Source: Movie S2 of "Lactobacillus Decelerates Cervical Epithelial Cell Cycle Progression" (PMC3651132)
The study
The authors add one of three Lactobacillus strains of human origin (L. rhamnosus from a gastric biopsy, L. reuteri from saliva, L. crispatus from the vagina) to ME-180 cells, an epithelial-like adenocarcinoma line from the human cervix, and ask whether the bacteria affect the host cell cycle, using live imaging, BrdU incorporation, flow cytometry and p21 measurements.

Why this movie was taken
It is the L. rhamnosus condition of a set of four (cells alone, and cells with each strain). ME-180 cells were grown overnight to a non-confluent monolayer on poly-D-lysine-coated glass-bottom dishes, then filmed with live bacteria at 37°C in 5% CO2. Single panel, differential interference contrast (DIC), 20× objective; no fluorescent marker, so grey levels are optical contrast only. One frame every 10 min for about 16 h; the printed clock runs from 00:00 to 15:50 h. No scale bar is visible in the frames supplied.

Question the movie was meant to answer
How do the ME-180 cells grow and divide over 16 h in the presence of L. rhamnosus, and where are the bacteria relative to the cells over that time?

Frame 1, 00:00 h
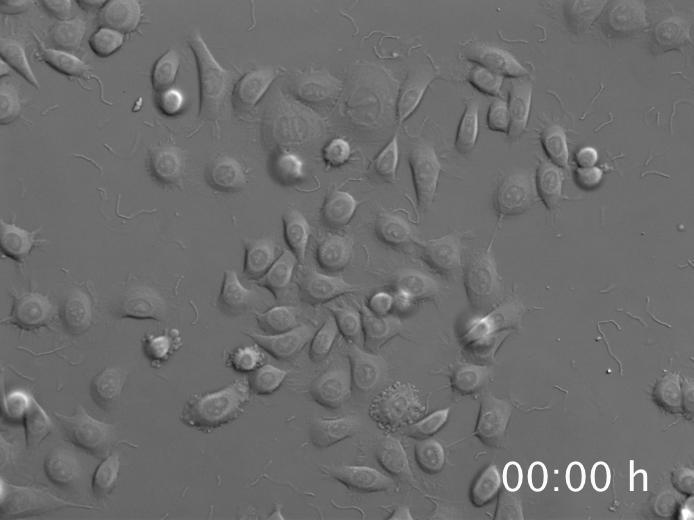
ME-180 cells are cervical adenocarcinoma cells that spread on the coated glass, gather into loose epithelial islands, and round up to divide before flattening again as two daughters. *L. rhamnosus* is a non-motile rod that grows by fermenting sugar to lactic acid; when daughter rods stay joined end to end they form chains. The two populations share one medium, so the bacteria could act on the host cell cycle by contact, by secreted products, or by acidifying the medium and using its sugar. The film tests whether the host cells keep dividing, and whether the bacteria collect on them or stay apart.

At the start the monolayer is sparse, with plenty of room to spread. Most cells are in interphase, flat or spindle-shaped with a clear nucleus and nucleoli, and many hold the glass with fine peripheral fibres. A few have rounded up; the touching round pair toward the upper right could be a recent division, but rounding alone does not separate mitosis from poor attachment or death. Several cells carry knobbly surface blebs, suggesting stress or early death, so some damage predates any long exposure. The bacteria appear as thin, wavy chains, lying mostly on open glass between cells, with few clearly on cell bodies, and still far too few to crowd the dish.

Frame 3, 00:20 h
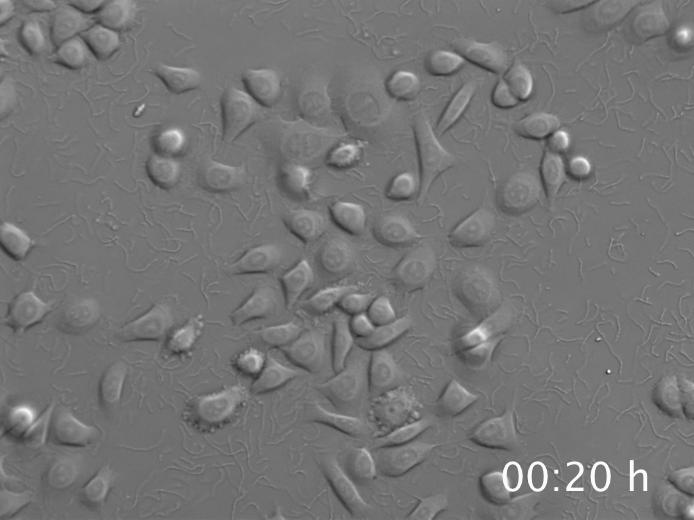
*L. rhamnosus* is settling out of the medium onto the glass: the scattered chains have become a loose carpet across the open areas within 20 min, already well advanced by 00:10. Lactobacilli typically need the better part of an hour or more to double, so growth alone cannot explain a several-fold rise; sinking of non-motile chains probably does. The sparse start therefore understated the dose. The chains still lie mainly between host cells, with few evident on cell bodies, though cell relief could hide some.

The ME-180 cells stay active. Many have lost their fine peripheral spikes and become angular or wedge-shaped, shifting position and rearranging contacts within the central island. This looks like actin-driven protrusion and crawling, perhaps recovery from handling; a bacterial effect cannot be judged from this film alone. The upper-right round pair has moved apart but neither partner has flattened, so a recent division remains unproven. The blebbing cells persist, and no new division is clear.

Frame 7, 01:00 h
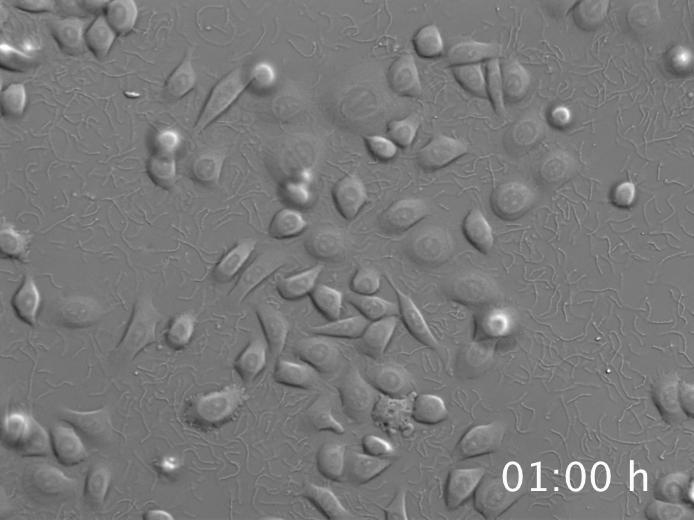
The ME-180 cells are recovering and crawling rather than dying off. Several knobbly cells, including one in the central island and one just above it, have become smooth and angular within 40 min. This corrects my earlier reading: much of the blebbing is reversible, so probably cortical contraction or retraction of the cell edge rather than early death, although two large knobbly cells low in the field persist.

The first probable division shows above the island. A bright sphere beside a broad flat cell, round since the start, lengthens by 00:50 and becomes two stacked bodies by 01:00, as in cytokinesis; only separate spreading would prove it. Two touching round cells in the central island also flattened between 00:30 and 00:50, as post-mitotic daughters would, though their division was not seen. At the upper left, an angular cell rounds into a sphere against a spindle-shaped neighbour by 00:50, a mitosis candidate. The upper-right round pair has separated further without lasting flattening, so both cells are probably weakly attached.

The *L. rhamnosus* carpet looks somewhat denser, from settling, growth or both, and still lies mainly on glass between cells that move freely through it.

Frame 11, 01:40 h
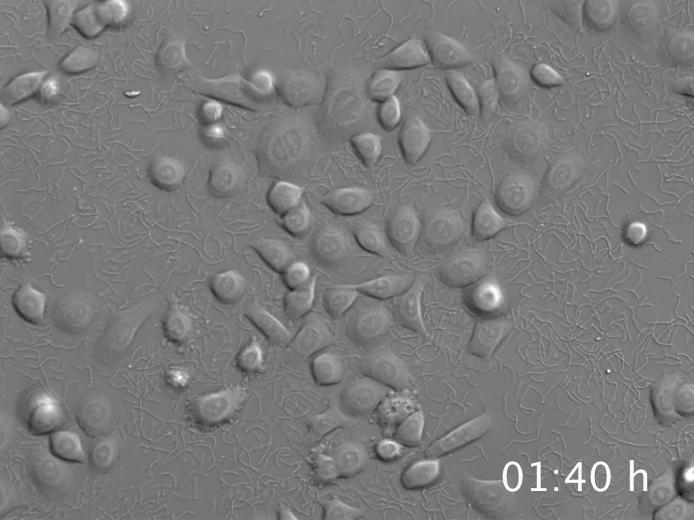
The ME-180 cells probably complete two divisions among *L. rhamnosus*, while other cells merely contract and re-spread. At the upper left, a cell resting on a neighbour and round since about 00:20 splits into two bodies by 01:10; they separate and crawl off together by 01:40, as new daughters would. Above the island, the stacked bodies become two bright cells by 01:20, and one has spread into an angular cell by 01:40, supporting cytokinesis there too.

My candidate against the spindle-shaped cell stays round for a further 40 min without splitting, so it is either in a slow mitosis or poorly attached. One upper-right round cell has become angular, so it can attach after all.

Blebbing runs the other way too, so "recovering" was too simple: three smooth cells left of and below the centre have become knobbly, one by 01:10 and the others later. Local cortical contraction or early injury could explain this. A cell within the island rounded up at about 01:30, which alone does not prove mitosis.

*L. rhamnosus* chains still lie mainly on glass, mingling with cell margins without visibly stopping migration.

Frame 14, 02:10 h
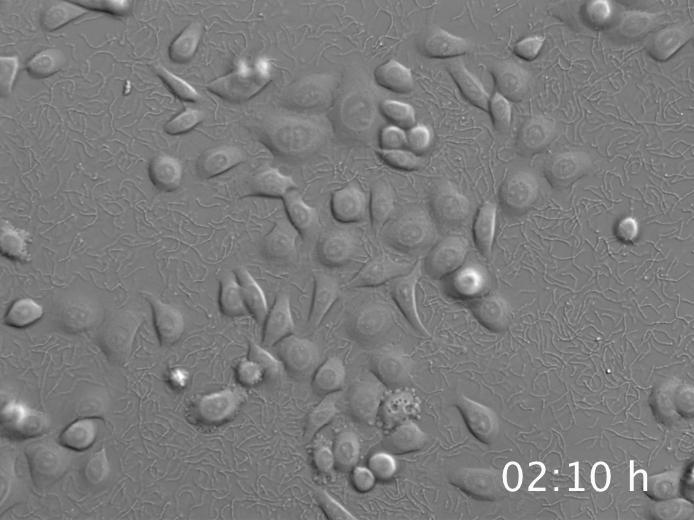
The ME-180 cells keep dividing, crawling and changing attachment. The cell that rounded against the spindle-shaped neighbour by 00:50 stays round through 02:00, then gives way by 02:10 to two bright bodies side by side, as in cytokinesis, about 80 min after rounding. Large blebs could look similar, so both must spread separately to confirm it. The pair that split near it at 01:10 has spread into two slim cells, and the pair above the island has also flattened, so both of those divisions are well supported.

The tight group above the island formed by migration: existing cells converged without a visible gain in number. The cell that rounded within the island re-spread as one elongated cell, so it was not dividing visibly, while a cell at the upper right edge has newly rounded. One knobbly cell left of centre became smooth by 02:10, again showing reversible blebbing; others remain knobbly.

*L. rhamnosus* chains look somewhat denser, probably increasingly from growth, yet remain mainly between cells without visibly blocking their movement.

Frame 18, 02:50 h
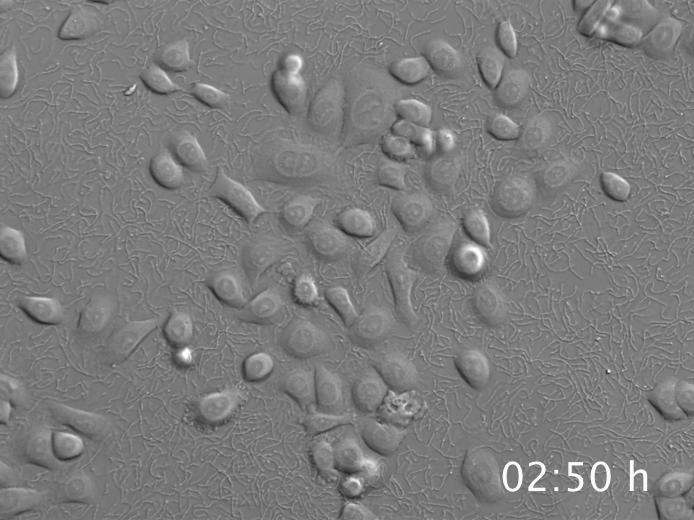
The ME-180 cells probably still divide with *L. rhamnosus* around them. The cell that had rounded at the upper right edge gave way within 10 min to two bright bodies, which began to flatten among their neighbours by 02:50, a sequence that fits cytokinesis and post-mitotic spreading better than blebbing, though overlap hides the final daughters. The upper-left bodies persist as a pair on the spindle cell, which favours cytokinesis over blebbing, but neither has spread yet. A cell in the tight group now shows two adjoining bright bodies, but after blebbing, so its division is unproven. The round cell at the island's right margin stays round, possibly in mitosis.

Cortical blebbing is fast and reversible: an island cell turned knobbly in 10 min, while two cells on the left became smooth just as quickly, arguing against committed death in those two.

Bacterial chains remain mainly on the glass between cells, with no clear build-up on cell bodies.

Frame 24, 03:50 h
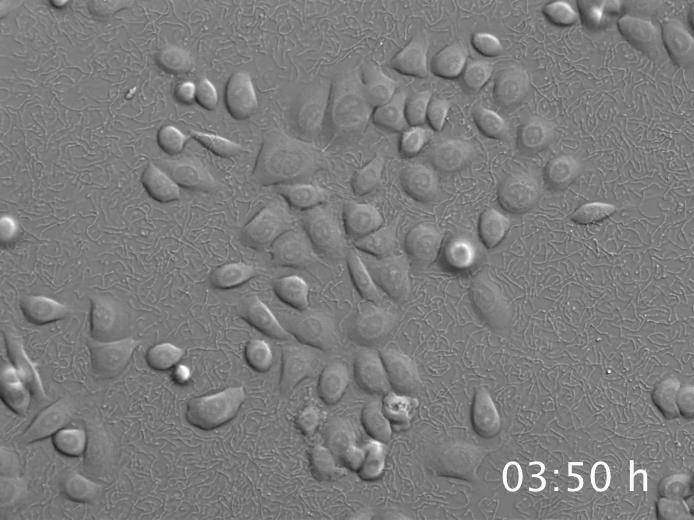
The ME-180 cells are completing divisions among *L. rhamnosus*, now with better evidence. In the tight group, the two bright bodies separate into round cells by 03:10. One spreads by 03:20 and the other by 03:40, leaving slim cells side by side, as expected when daughters rebuild their adhesions after cytokinesis. The upper-left bodies leave the spindle-shaped cell and resolve into two separate cells by 03:30, one slim and one still round, which strongly supports the division begun at 02:10.

The round cell at the island's right margin has not divided over this whole hour. Prolonged mitosis or weak attachment could explain that. A left-edge cell rounded by about 03:10 and is a new candidate.

The knobbly cells in the island and at lower left became smooth and spread, again showing reversible blebbing. One low in the field has instead contracted into a compact, rough body, possibly dying.

The bacterial carpet looks finer and somewhat denser, probably through growth, yet cells still crawl through it and chains remain mainly between them.

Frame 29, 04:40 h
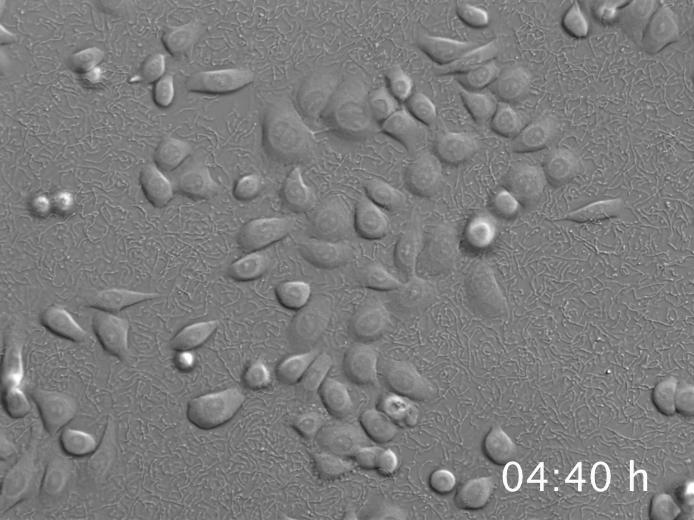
The ME-180 cells have completed another division in the presence of *L. rhamnosus*. The left-edge candidate, rough-surfaced at 04:00, becomes two bodies by 04:10, then two separate round cells of similar size. Their persistence makes blebbing unlikely and fits cytokinesis, though neither daughter has re-spread after 30 min. The small upper-left pair has settled into two elongated cells, so the partner that was still round has regained adhesion.

Below the centre, two existing cells merely met: by 04:10 one had shortened against a round neighbour, mimicking new daughters, before one spread into the island and the other turned knobbly. A round cell also left the lowest cluster, showing migration rather than proliferation.

The round cell at the island's right margin remains undivided, making mitotic delay or poor attachment likelier than a normal mitosis. The rough, vacuole-like body low in the island has not re-spread, supporting injury.

*L. rhamnosus* forms a finer, tighter mesh between cells, probably through growth, without visibly halting crawling.

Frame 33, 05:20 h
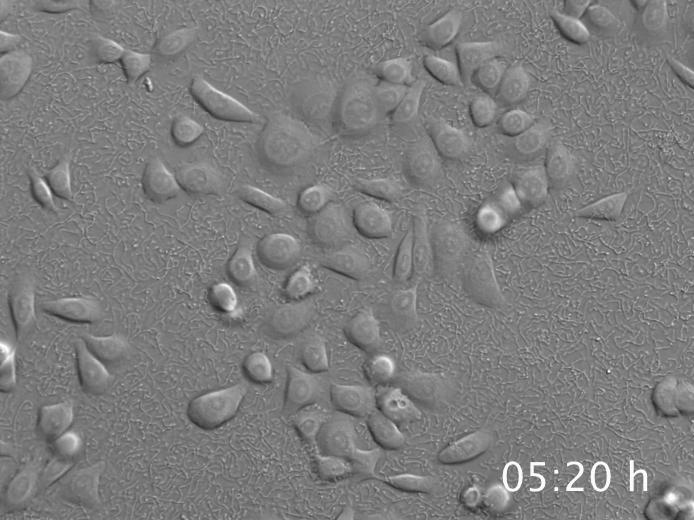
ME-180 cells can finish division and re-adhere among *L. rhamnosus*. The left-edge pair stays round through 05:10, then spreads by 05:20 into two tapered cells side by side, confirming the division inferred at 04:10. These daughters took over an hour to rebuild their adhesions, longer than the tight-group pair, but two divisions cannot show a bacterial delay.

Two new mitosis candidates have rounded by 05:00, one low in the island and one at lower left; neither has split. The island's right-margin cell also remains undivided, while the vacuole-like body has not recovered.

Left of centre, a cell crawls toward the island with a small bright body at its side and rounds up on the way. The body is probably an adhering dying cell or fragment, not a daughter.

Blebbing again runs both ways: one cell below the centre roughens by 05:10 while another smooths. The bacterial mesh is finer and mainly between cells, though around contracted cells DIC cannot separate rods from retraction fibres.

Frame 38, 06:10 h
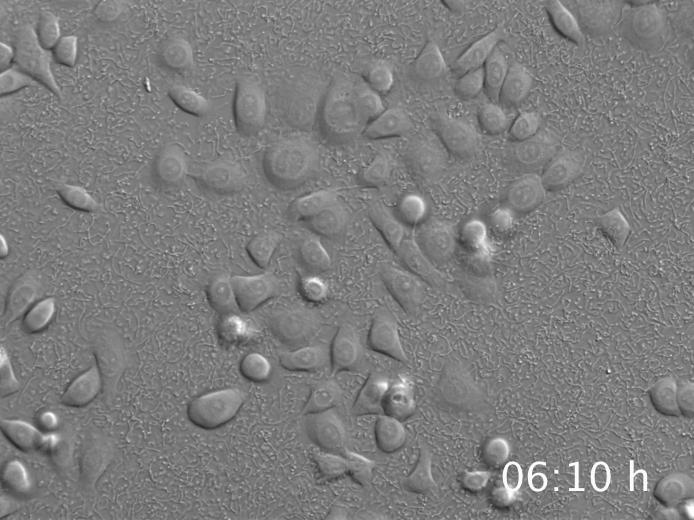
ME-180 cells keep moving and changing shape among *L. rhamnosus*, but no division is completed convincingly here. The lower-left candidate gives way to two small bright bodies by 06:00, still together at 06:10, which fits cytokinesis; blebbing or overlap is not excluded until both spread. The low-island candidate instead turns knobbly by 05:40 and collapses against the vacuole-like body, so contraction or injury now looks likelier than mitosis.

The daughters from the left edge lose contact and crawl apart. The two slim upper-left cells migrate into a neighbouring group, enlarging it without division.

Two spread island cells round up by 06:00–06:10, one still tethered by a thin retraction fibre: new mitosis candidates. The right-margin cell now has rough bright material beside it but no clean split. Left of centre, the cell with the adhering fragment becomes a rough, bright mass, probably dying.

The bacterial mesh remains mainly on glass between cells and still does not visibly obstruct migration.

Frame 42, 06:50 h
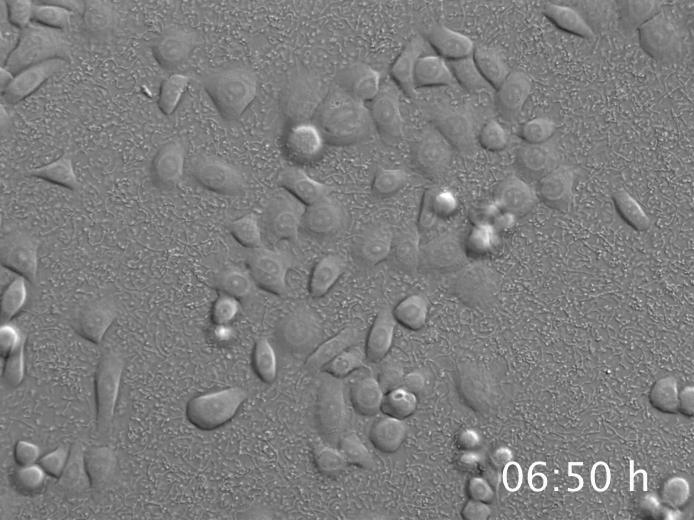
ME-180 cells are still entering mitosis, and probably dividing, among *L. rhamnosus*. Above the island, a large, well-spread cell retracts smoothly into a lemon shape by 06:30 and a tall sphere by 06:40. This is the most convincing mitotic rounding so far, as expected when adhesions dismantle and cortical tension rises. The cell had shown two or three nuclear profiles side by side since the start, so it is probably multinucleate and carries extra chromosomes and centrosomes; in binucleated HeLa cells, another cervical cancer line, about 90% of mitoses were multipolar [PMC3208627]. Clean daughters are therefore not assured.

In the lowest cluster, a round cell gives way to two similar bright bodies between 06:20 and 06:30; they persist, fitting cytokinesis. Another cell crawls into that cluster, so its growth is partly migration. One rounded island cell roughens at 06:20, then re-spreads as a single cell, so it did not visibly divide. The tethered one stays round. The lower-left bodies merge into a changing group, leaving their fate unresolved.

The supposedly dying mass left of centre now shows a smoother cell beside a bright fragment, so I called death too early.

The bacterial mesh looks more granular and dense, probably from growth, but still lies mainly between cells.

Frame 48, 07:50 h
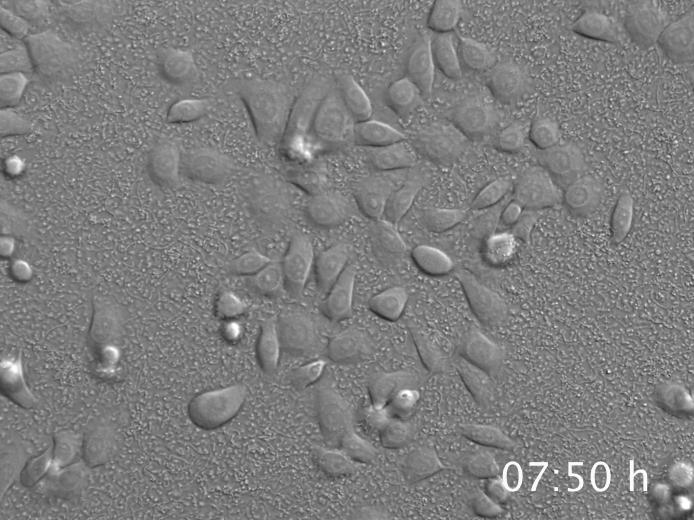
ME-180 cells still complete divisions among *L. rhamnosus*, but rounding up now has mixed outcomes. At the left edge, a cell round since about 07:00 becomes lobed by 07:30 and two separate bright bodies by 07:40, fitting cytokinesis. In the lowest cluster, the two bodies first seen at 06:30 separate after 07:00 and spread by 07:20–07:50, one crawling away. The tethered island cell becomes two bodies by 07:00 and two angular cells by 07:30, probably daughters, though neighbours overlap.

The large multinucleate cell fares differently: a smooth sphere for about 40 min until 07:20, it roughens at 07:30 and collapses into bright fragments with no clear daughters, so death during or just after mitosis is likelier than division. A multipolar spindle could explain that, but chromosomes cannot be resolved here. At lower left, a spindle cell rounds within 10 min, stays spherical to 07:40, then gives a bright body with ragged material, either uneven cytokinesis or blebbing.

The cell with the adhering fragment spread thin, then rounded and roughened by 07:50. The right-margin mass is now a fringed, rough ball, probably dying.

The bacterial mesh is denser, probably from growth, yet still mainly between cells; whether it causes these losses cannot be judged here.

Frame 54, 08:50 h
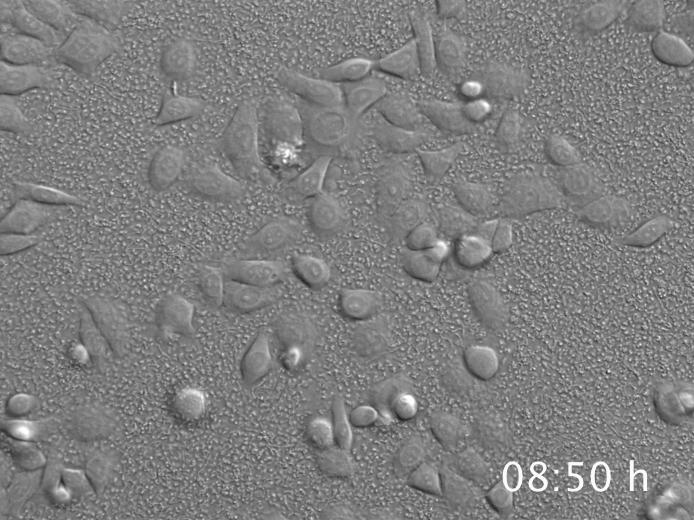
ME-180 cells still enter and probably complete mitosis within the dense *L. rhamnosus* carpet. The clearest sequence yet is in the upper right group: a flat cell rounds by 08:10, stays smooth and spherical, elongates at 08:40 and becomes two similar bright bodies by 08:50. Roughly half an hour round, then lengthening and splitting, fits anaphase and cytokinesis; re-spreading is still to come. The left-edge daughters re-spread into tapered cells by 08:00, confirming that division. An oval cell at the island's centre also rounds, roughens, then yields two bodies by 08:30, a likely division, while the third cell there seems to be a neighbour that crawled up. New candidates are a large teardrop-shaped cell low on the left, now a fringed sphere, and a smooth sphere below the island's right margin.

The right-margin ball has smoothed, so I called it dying too soon. The cell with the adhering fragment has re-spread and partly contracted again. The bright fragments above the island have not recovered, supporting death. At lower left, one body re-spreads while the other stays compact, leaving uneven division or blebbing open.

Bacteria remain mainly between cells.

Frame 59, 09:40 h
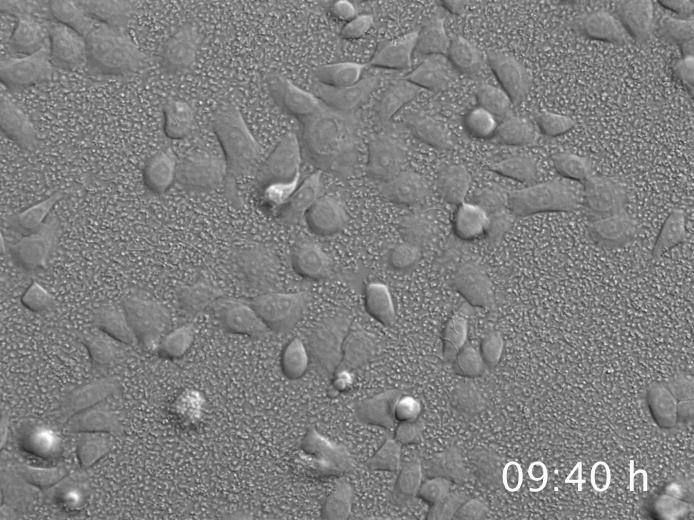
ME-180 cells still complete mitosis in the dense *L. rhamnosus* carpet, and one now does so in full view. A smooth round cell below the island's right margin lengthens by 09:20, splits into two equal spheres by 09:30, and its daughters flatten into ovals by 09:40, while a neighbour crawls up beside them. Elongation, cytokinesis and early re-adhesion within about 20 min show no obvious delay in late mitosis, though entry into mitosis could still be altered. The upper-right pair also re-spreads by about 09:10, confirming its division; a bright round cell nearby is a new candidate.

The fringed sphere at lower left instead roughens by 09:30 and becomes studded with blebs, with no daughters, so death during mitosis or severe contraction is likely. The bright fragments above the island have gathered into a smooth crescent against a spread cell; partial recovery or a neighbour clearing debris is possible, so death there is less certain than I said. The right-margin ball remains undivided.

Bacteria still lie mainly between cells.

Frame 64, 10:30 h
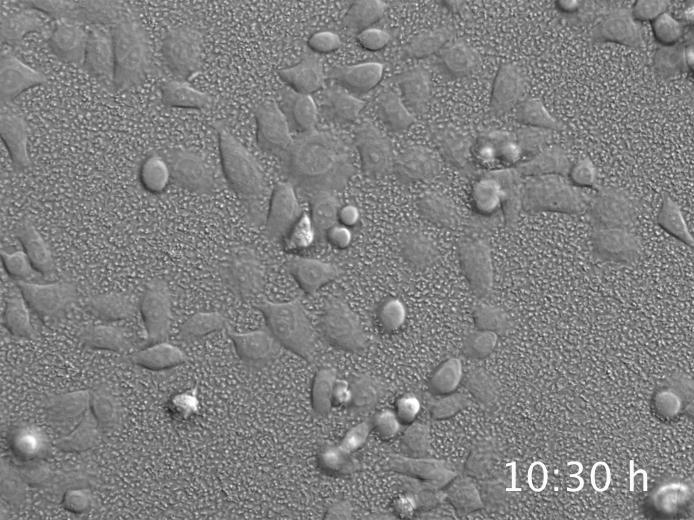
ME-180 cells keep entering and completing mitosis in the dense *L. rhamnosus* carpet. Just right of the bright crescent above the island, a low, rounded cell pulls up into a smooth sphere by 10:00, splits by 10:20 and yields two clean, similar spheres by 10:30. About 20 min from full rounding to cleavage gives no sign of mitotic arrest in this cell. The upper-right candidate also becomes two persistent bright bodies from 10:10, probably daughters. The pair that divided at 09:30 flattens further, confirming re-adhesion, while its neighbour crawls away. In the island's central gap, a crawling angular cell rounds within 10 min, a new candidate.

Losses continue too. The bleb-studded lower-left sphere shrinks into a compact, spiky remnant, strengthening the case for death. The crescent becomes a rough, granular wedge, so the recovery I considered looks less likely. Low in the island, a spread cell rounds up against a persistent bright round one. The two touching bodies mimic daughters, but the newcomer may itself be entering mitosis. A two-lobed body below them stays joined, so it is either an incomplete division or two overlapping cells.

The right-margin ball remains undivided, and bacteria still lie mainly between cells.

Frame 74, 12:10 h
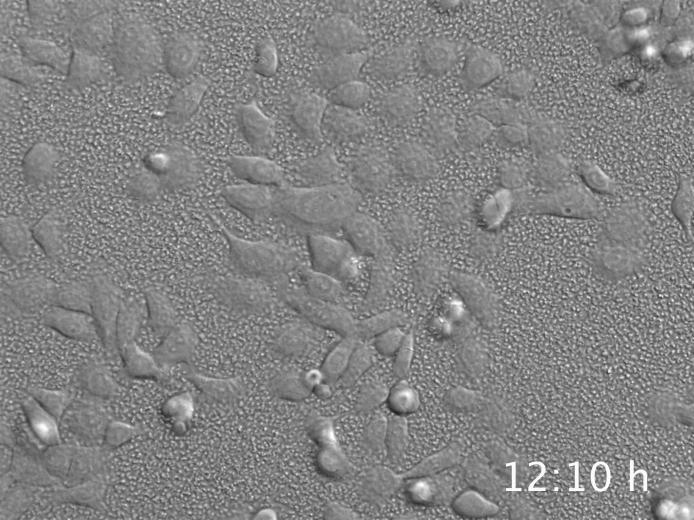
ME-180 cells divide in a burst among *L. rhamnosus*, so the dense carpet still imposes no obvious mitotic block. The central-gap candidate stays round to 11:00, is splitting by 11:10–11:20 and spreads as two separate cells by 11:40–11:50. Its flat neighbour, rounded by 10:50, splits by 11:30 and its daughters flatten by 11:50. Cortical rounding, cleavage and re-adhesion therefore still run to completion within roughly an hour. The cell rounding low in the island also divides: it becomes two bodies by 10:40–10:50 and then two slim cells, while its bright neighbour remains undivided. The right-edge and far-left round cells yield pairs by 10:50 and 11:10, though one far-left daughter stays bright and compact. The pair from 10:20 has already flattened by 10:50.

Another cell right of the gap rounds by 10:40, roughens by 11:00 and ends as lobed bodies, either failed division or death. The two-lobed body low in the island is still joined. The granular wedge dwindles to rough material against a smooth cell, perhaps debris being cleared. The right-margin ball remains undivided, and bacteria still lie mainly between cells.

